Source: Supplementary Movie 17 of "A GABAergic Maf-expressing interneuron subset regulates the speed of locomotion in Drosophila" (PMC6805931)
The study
The authors study nerve cord neurons of Drosophila larvae that express the Maf transcription factor Traffic Jam (TJ). They switch on different subsets of these neurons in freely moving larvae and examine posture and crawling.

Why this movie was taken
It shows one subset, the interneurons expressing both TJ and Period (Per). A third-instar (L3) larva carries TJ-Flp, LexAop>Stop>dTrpA1 and Per-LexA, so the heat-activated channel dTrpA1 is made only where both drivers are active. In the manual assay, a larva on a grape-juice agar plate is watched for 30 s at 23 °C (channel inactive), then for 30 s at 31 °C (neurons activated). Single greyscale view, larva bright on a dark background; no fluorescent reporter is described for this movie. The first and last frames carry no label, clock or scale bar. Not stated: whether the clip includes both temperatures, where any switch falls, the frame interval and the playback speed.

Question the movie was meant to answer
Does activating the TJ+/Per+ interneurons change how the larva moves or holds its body, and if so, how?

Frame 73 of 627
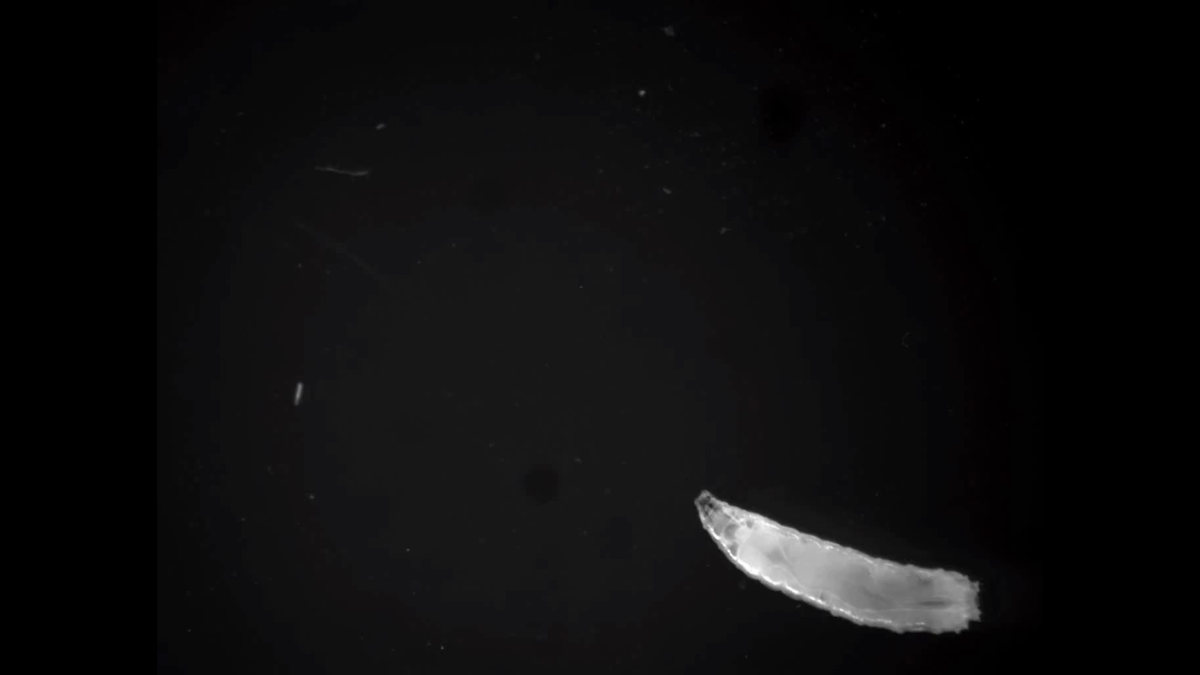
A third-instar larva crawls by peristalsis: body-wall muscles contract segment by segment, from tail to head in forward crawling, while the head swings sideways to steer. Motor neurons in the ventral nerve cord drive these muscles, and premotor interneurons set how long each segment contracts and how quickly the wave passes on. In other work, Per-expressing median interneurons (PMSIs) were found to be glutamatergic, putatively inhibitory premotor cells that regulate crawling speed (PMC4559423). The TJ+/Per+ cells may overlap with that group, but not only with it: the study also targets a TJ+/Per+ subset through the GABA-synthesis gene Gad1. Here dTrpA1 is confined to cells using both drivers. Warming to 31 °C should open this cation channel and depolarise them, so the test is whether forcing them to fire alters wave propagation, muscle tone or posture.

The opening card gives 23 °C, so the channel should be closed and this first view is the baseline. The larva is extended, with its tapered head, marked by the dark mouthparts, reaching ahead of the broad, blunt tail. Its body bends gently to one side, which fits ordinary steering or a pause. Folds in the posterior cuticle suggest shortened tail segments, possibly the start of a forward wave, but one frame cannot show movement. The larva is neither tightly curled nor obviously limp.

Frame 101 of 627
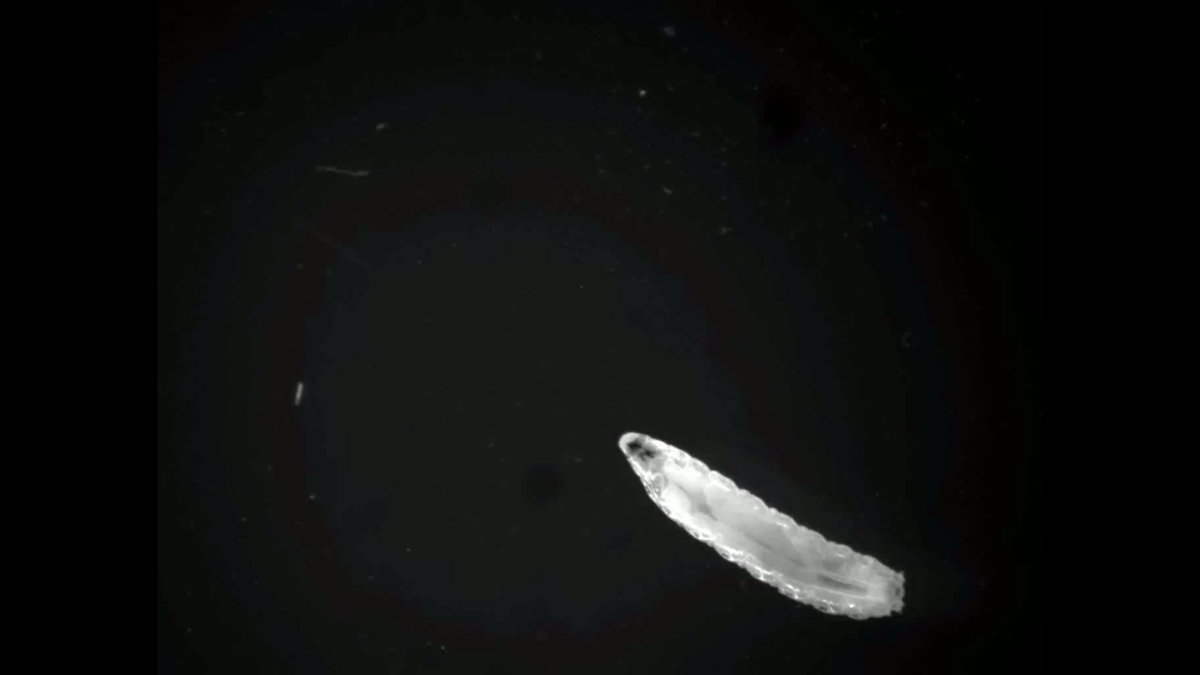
The larva is crawling forward: head and tail both advance along the body axis, by roughly a quarter to a third of a body length. Progress comes in two pushes separated by a near-halt, as expected if successive peristaltic waves each carry the body one stride. The head cycles too, from a narrow tip to a blunter, rounded front as the body moves up, then narrow again, and blunt once more with the second push. This probably reflects retraction and protraction of the head and mouth hooks, which grip the substrate between waves. I cannot follow a single contraction from segment to segment here.

The gentle bend relaxes somewhat as the head leads the body onto a slightly new heading, supporting the steering reading over a fixed postural bend. Motor neurons are therefore being recruited in sequence, with no block of locomotion, as expected at 23 °C with the channel closed and the TJ+/Per+ neurons left to their normal timing.

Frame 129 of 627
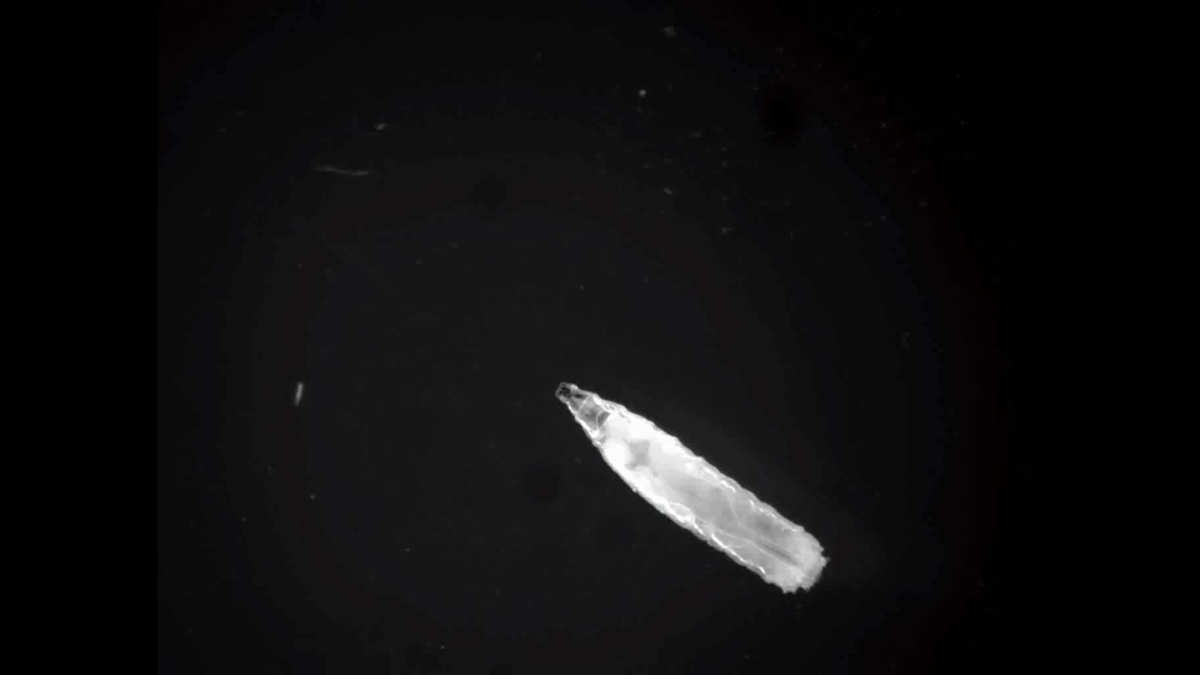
The larva keeps crawling forward, its motor circuit still producing repeated strides. Head and tail both gain about a quarter of a body length. The head first reaches out to a narrow tip, then holds nearly still while the tail creeps up slightly. The front then becomes blunt again, and head and tail move ahead almost together, fastest midway through this second push, before the head ends narrow and extended. In other work, a stride has a piston phase, in which head and tail move together, and a wave phase (PMC9199175). The joint advance fits the piston phase, although segmental contractions are still not resolvable here.

The trunk has nearly straightened as it follows the head, so the early bend was a reversible steering posture. Left and right body-wall muscles are probably now more evenly active. Nothing suggests sustained contraction or paralysis. The near-halt resembles the earlier one and comes about 20 frames after the previous stride, so it is best read as the normal pause between strides at 23 °C.

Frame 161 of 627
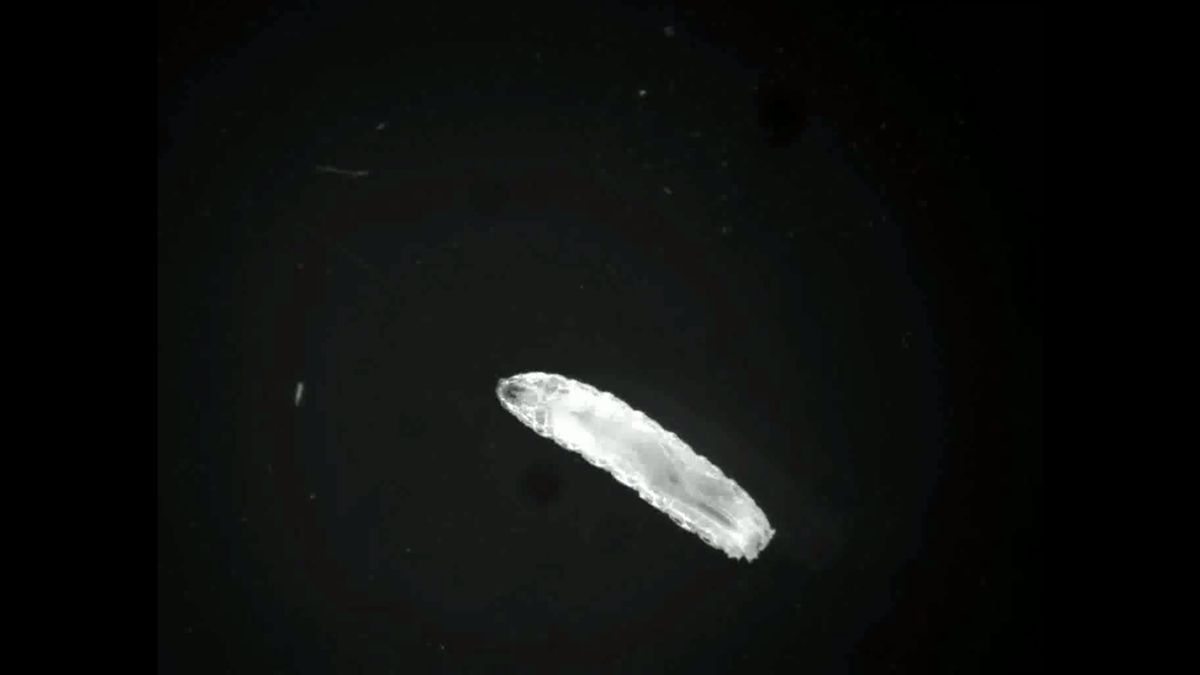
The larva keeps crawling forward while its head begins to steer onto a new heading. After a brief near-halt, the head pushes ahead further than the tail. A second push then carries head and tail forward together, for a net gain of about a fifth of a body length. The head then draws back slightly, and the front ends broad and rounded as the tail creeps up. This supports the earlier reading of head and mouthpart retraction between extensions.

At its longest reach the narrow head angles away from the trunk by nearly twenty degrees, while the trunk itself hardly changes heading. Anterior muscles on the inner side of the bend are probably more active, while the trunk still advances. Cuticular folds now scallop much of the trunk margin, consistent with shortened segments, though a travelling wave is still not traceable. Steering and propulsion therefore coexist without a locked posture or lasting arrest. The slightly smaller gain falls within ordinary stride variation.

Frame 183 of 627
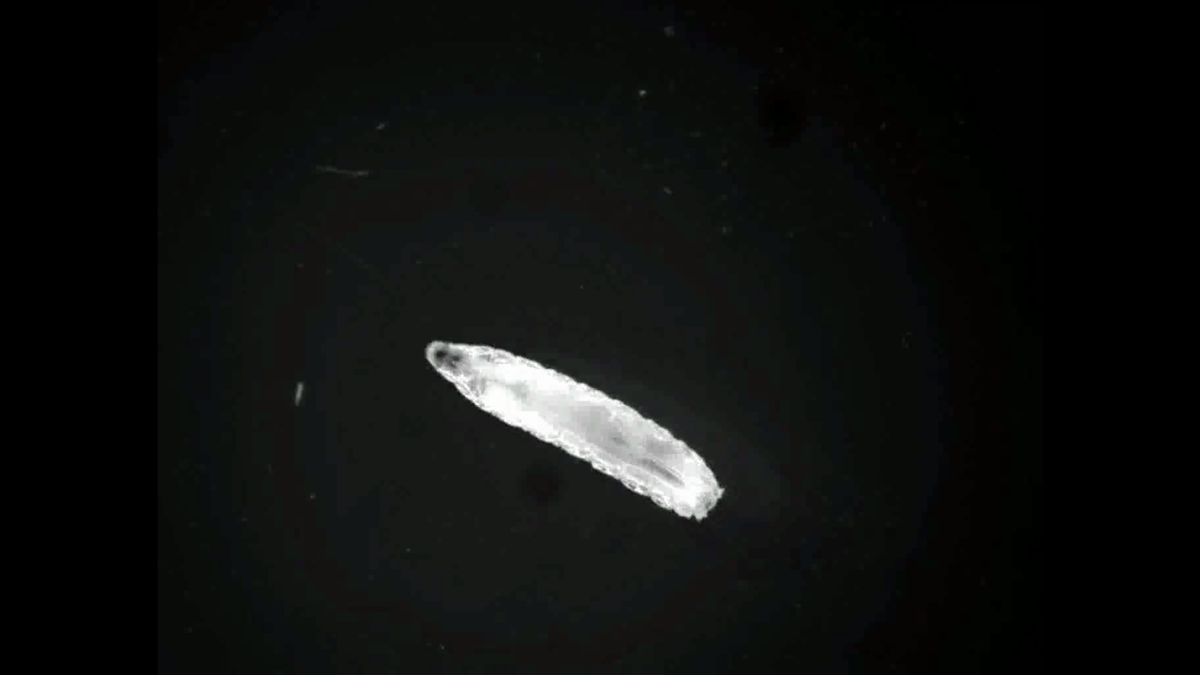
The larva completes its turn while still crawling. The head surges out by about a sixth of a body length while the tail moves less. The narrow tip then holds nearly still as the tail closes up behind it, so the body first lengthens by about a tenth and then shortens again. The mouth hooks probably anchor the front while contracting posterior segments draw the rear forward. After a brief halt, in which the front broadens, a second push advances the head about twice as far as the tail. The net gain is about a quarter of a body length at the head and a fifth at the tail.

The trunk swings a few degrees onto the head's heading, leaving the body almost straight, so the anterior bend was again transient steering. This head-first extension with delayed tail following is less synchronous than the earlier joint advance, though sparse sampling may hide an initial tail step. Neither arrest nor fixed posture has appeared, so variable head-tail coupling belongs to the 23 °C baseline of this larva.

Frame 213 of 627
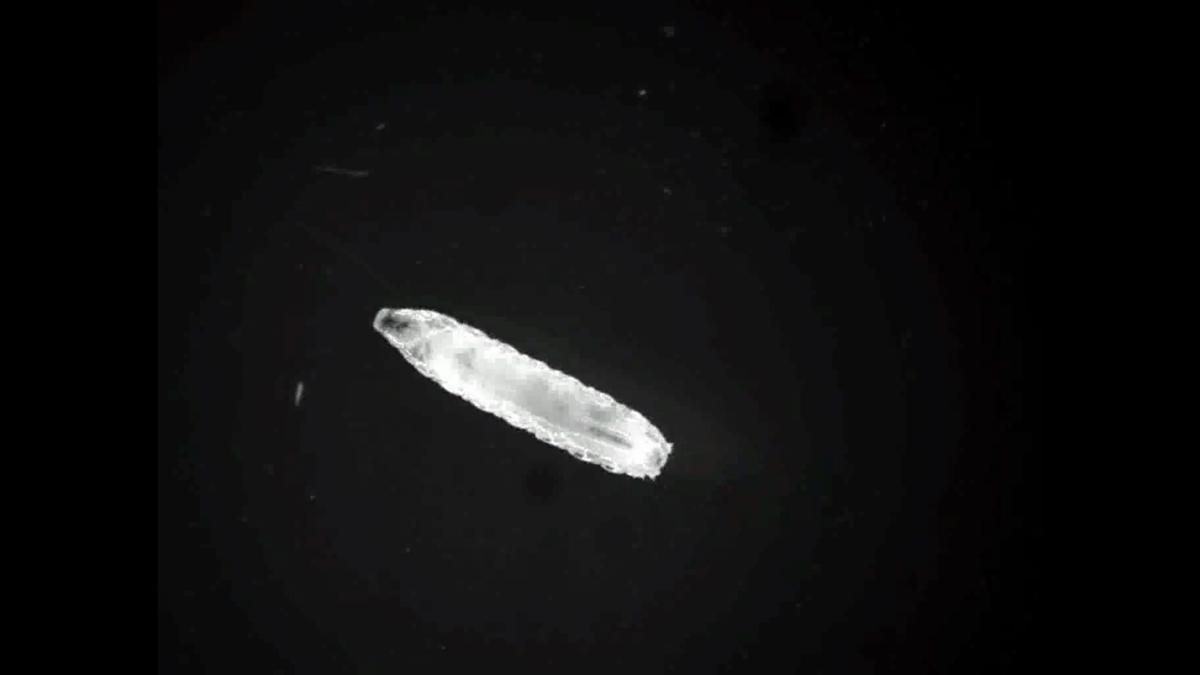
The larva sweeps its head sideways, then resumes forward peristalsis. Its head first narrows and angles off the trunk axis while the tail stays nearly in place, stretching the body by about a tenth. Muscles on the inner side of this bend probably contract harder. The tail then advances by about a fifth of a body length while the head gains little, and the body becomes slightly shorter than at the start. Finally the head straightens and pushes ahead, with a smaller tail advance.

The trunk barely changes heading, so this looks like a sampling head sweep that did not become a turn. Because forward waves begin posteriorly, the tail step is better read as the start of a new stride; the delayed tail movement in the previous note may have been the same, rather than the rear catching up.

Head and tail both gain about a fifth of a body length, within the earlier range, so head sweeps and brief holds occur with the TJ+/Per+ neurons unstimulated.

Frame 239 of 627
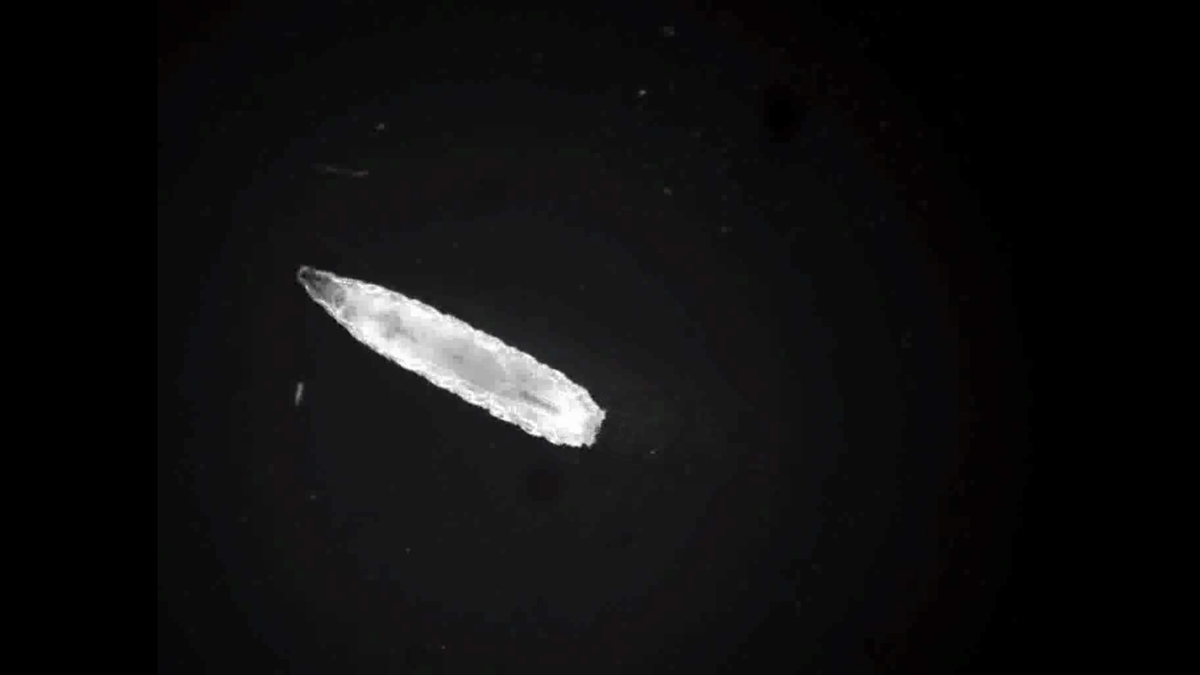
The larva keeps crawling along a nearly straight path, finishing one stride and making another. The head first reaches out while the tail stays put, so the body lengthens by nearly a tenth. The tail then steps in behind a stationary head, and both ends almost stop. In the next push, head and tail advance together with the front blunt. The head then narrows and surges further ahead while the tail gains less.

This order supports the piston-like start known from other work: tail and head move together first, and the head is probably released and extended once the wave reaches the front. Internal pressure from segmental shortening may help drive that extension. The blunt front thus accompanies propulsion, not only pauses.

The head gains over a quarter of a body length and the tail about a fifth, with little bending, so left and right muscles are probably recruited fairly evenly. Phasic contraction persists, as expected of an unstimulated circuit at 23 °C.

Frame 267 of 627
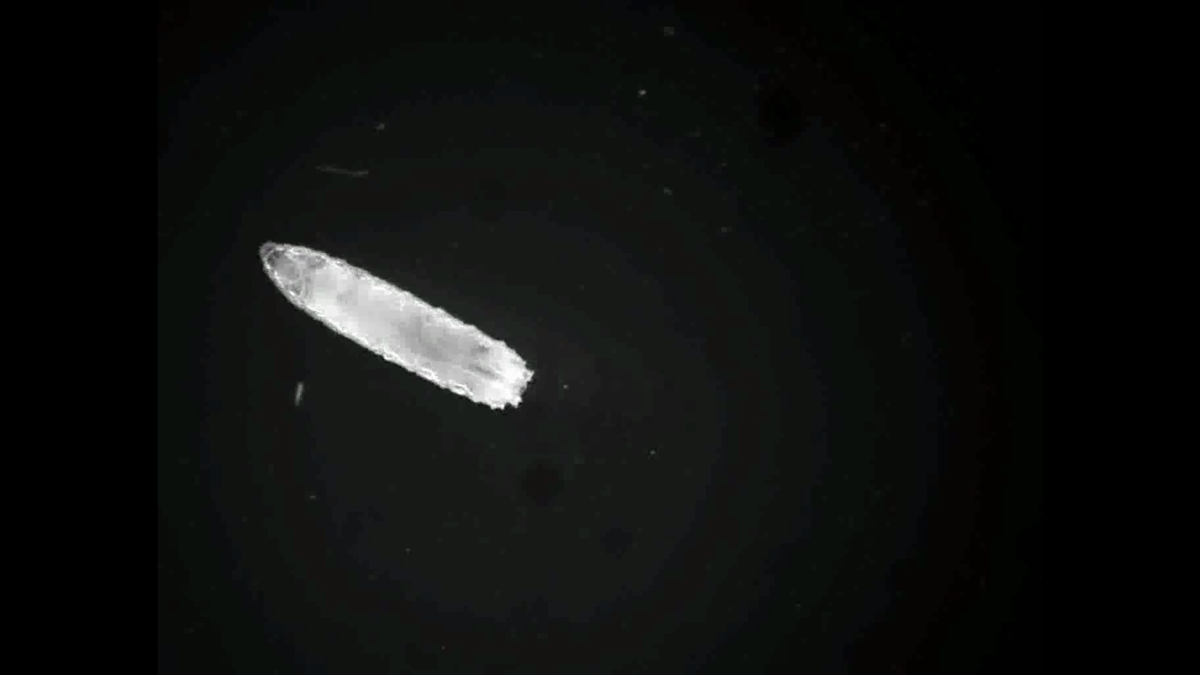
The larva keeps crawling forward in an unchanged direction, but this interval ends with its body shorter than it began. The tail first steps in slightly behind a nearly still head and both ends pause. The front then turns blunt as the tail leads a small advance, and head and tail surge together before the head narrows again. The head then holds its place, probably anchored by the mouth hooks, while the tail draws in again and the front broadens.

The tail gains nearly a quarter of a body length and the head only about half that, so the larva is shortened by about a tenth. Posterior longitudinal muscles are probably contracting ahead of the next head extension, which makes this a stride phase rather than lasting muscle tone. A tail-only step now recurs after each head extension, so joint movement of both ends is only part of this larva's stride.

The trunk stays straight and phasic drive continues at 23 °C. If shortening persisted without a new head extension, that would be worth noting.

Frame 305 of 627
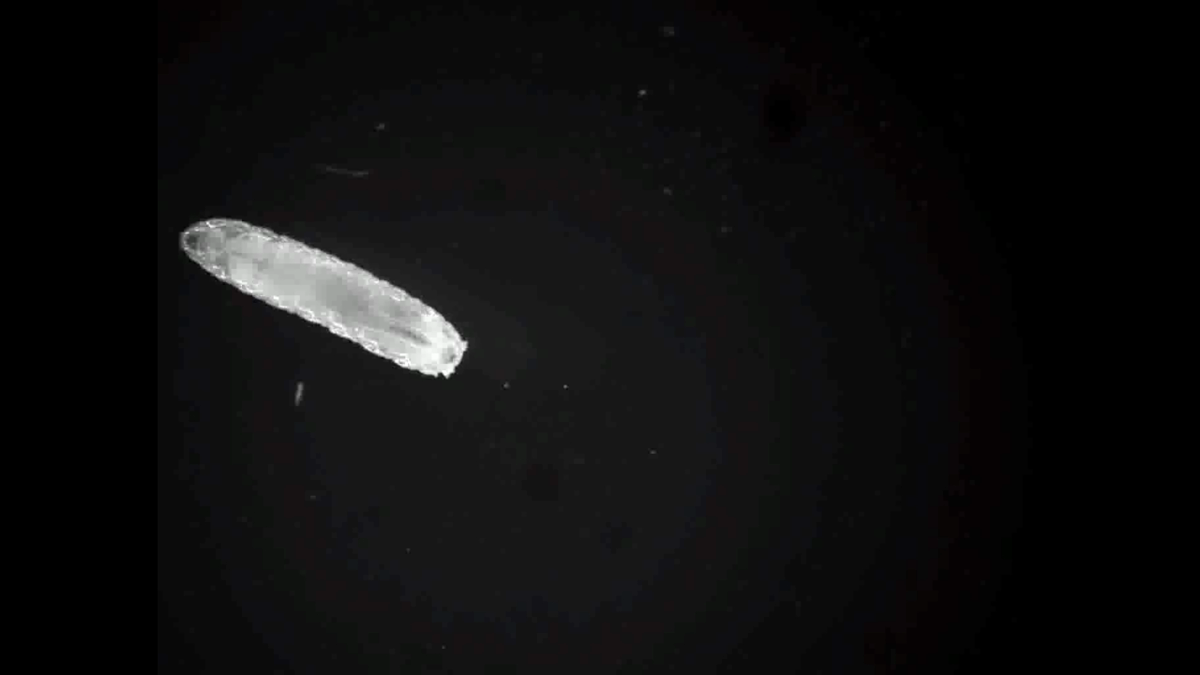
The larva completes the head extension left pending before, so its shortening was a phase of the stride and not lasting tone. The head surges out to a narrow tip by nearly a fifth of a body length while the tail barely moves, lengthening the body by about 15%. Both ends then almost stop with the body stretched. Next the tail draws in over two successive steps while the head gains only a little, and the front finally broadens as the body returns to its starting length. Probably the mouth hooks hold the front while posterior segments contract and begin a new wave.

The narrow head angles slightly off the trunk, whose axis swings a few degrees after it, consistent with mild steering. Head and tail each gain about a quarter of a body length, but over a longer interval than before, including the stretched pause, during which the tail stays put for roughly 15 frames. Such a lull is ordinary variation in wave initiation at 23 °C, and contraction resumes without a locked posture.

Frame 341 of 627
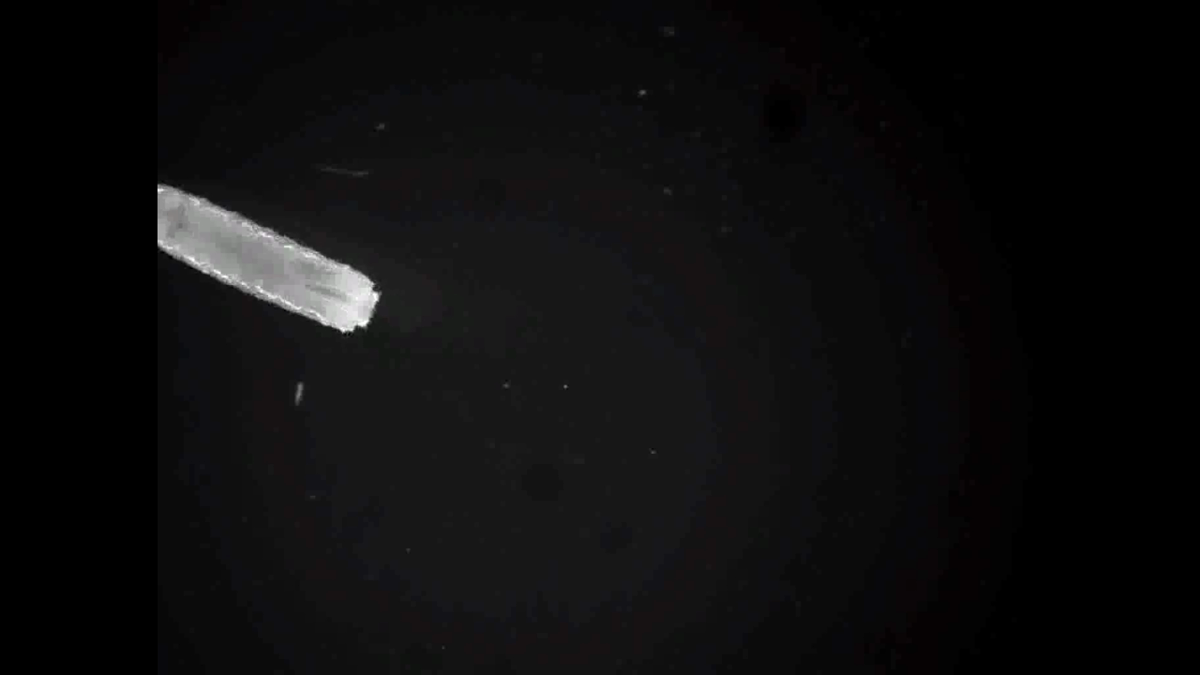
The larva keeps crawling and leaves the field head first, with its motor circuit still launching posterior contractions. The narrow head extends out of view while the tail steps in. The tail then nearly stops as the front rounds off at the edge of view. It moves ahead again, slows, and makes its largest step last, gaining about a third of a body length overall. This is more than in the previous interval of similar length, so the lull there now looks like a passing pause, not a lasting slowing of wave initiation.

The rear end is squared off during the tail's larger steps, with a smoother trunk margin, and rounds again as the trunk becomes scalloped. Terminal segments probably contract and widen as each wave begins, stretching the trunk ahead, before the trunk shortens and folds its cuticle.

Head sweeps and full body length can no longer be judged. The visible trunk is straight and still moving, completing a baseline of steady crawling at 23 °C.

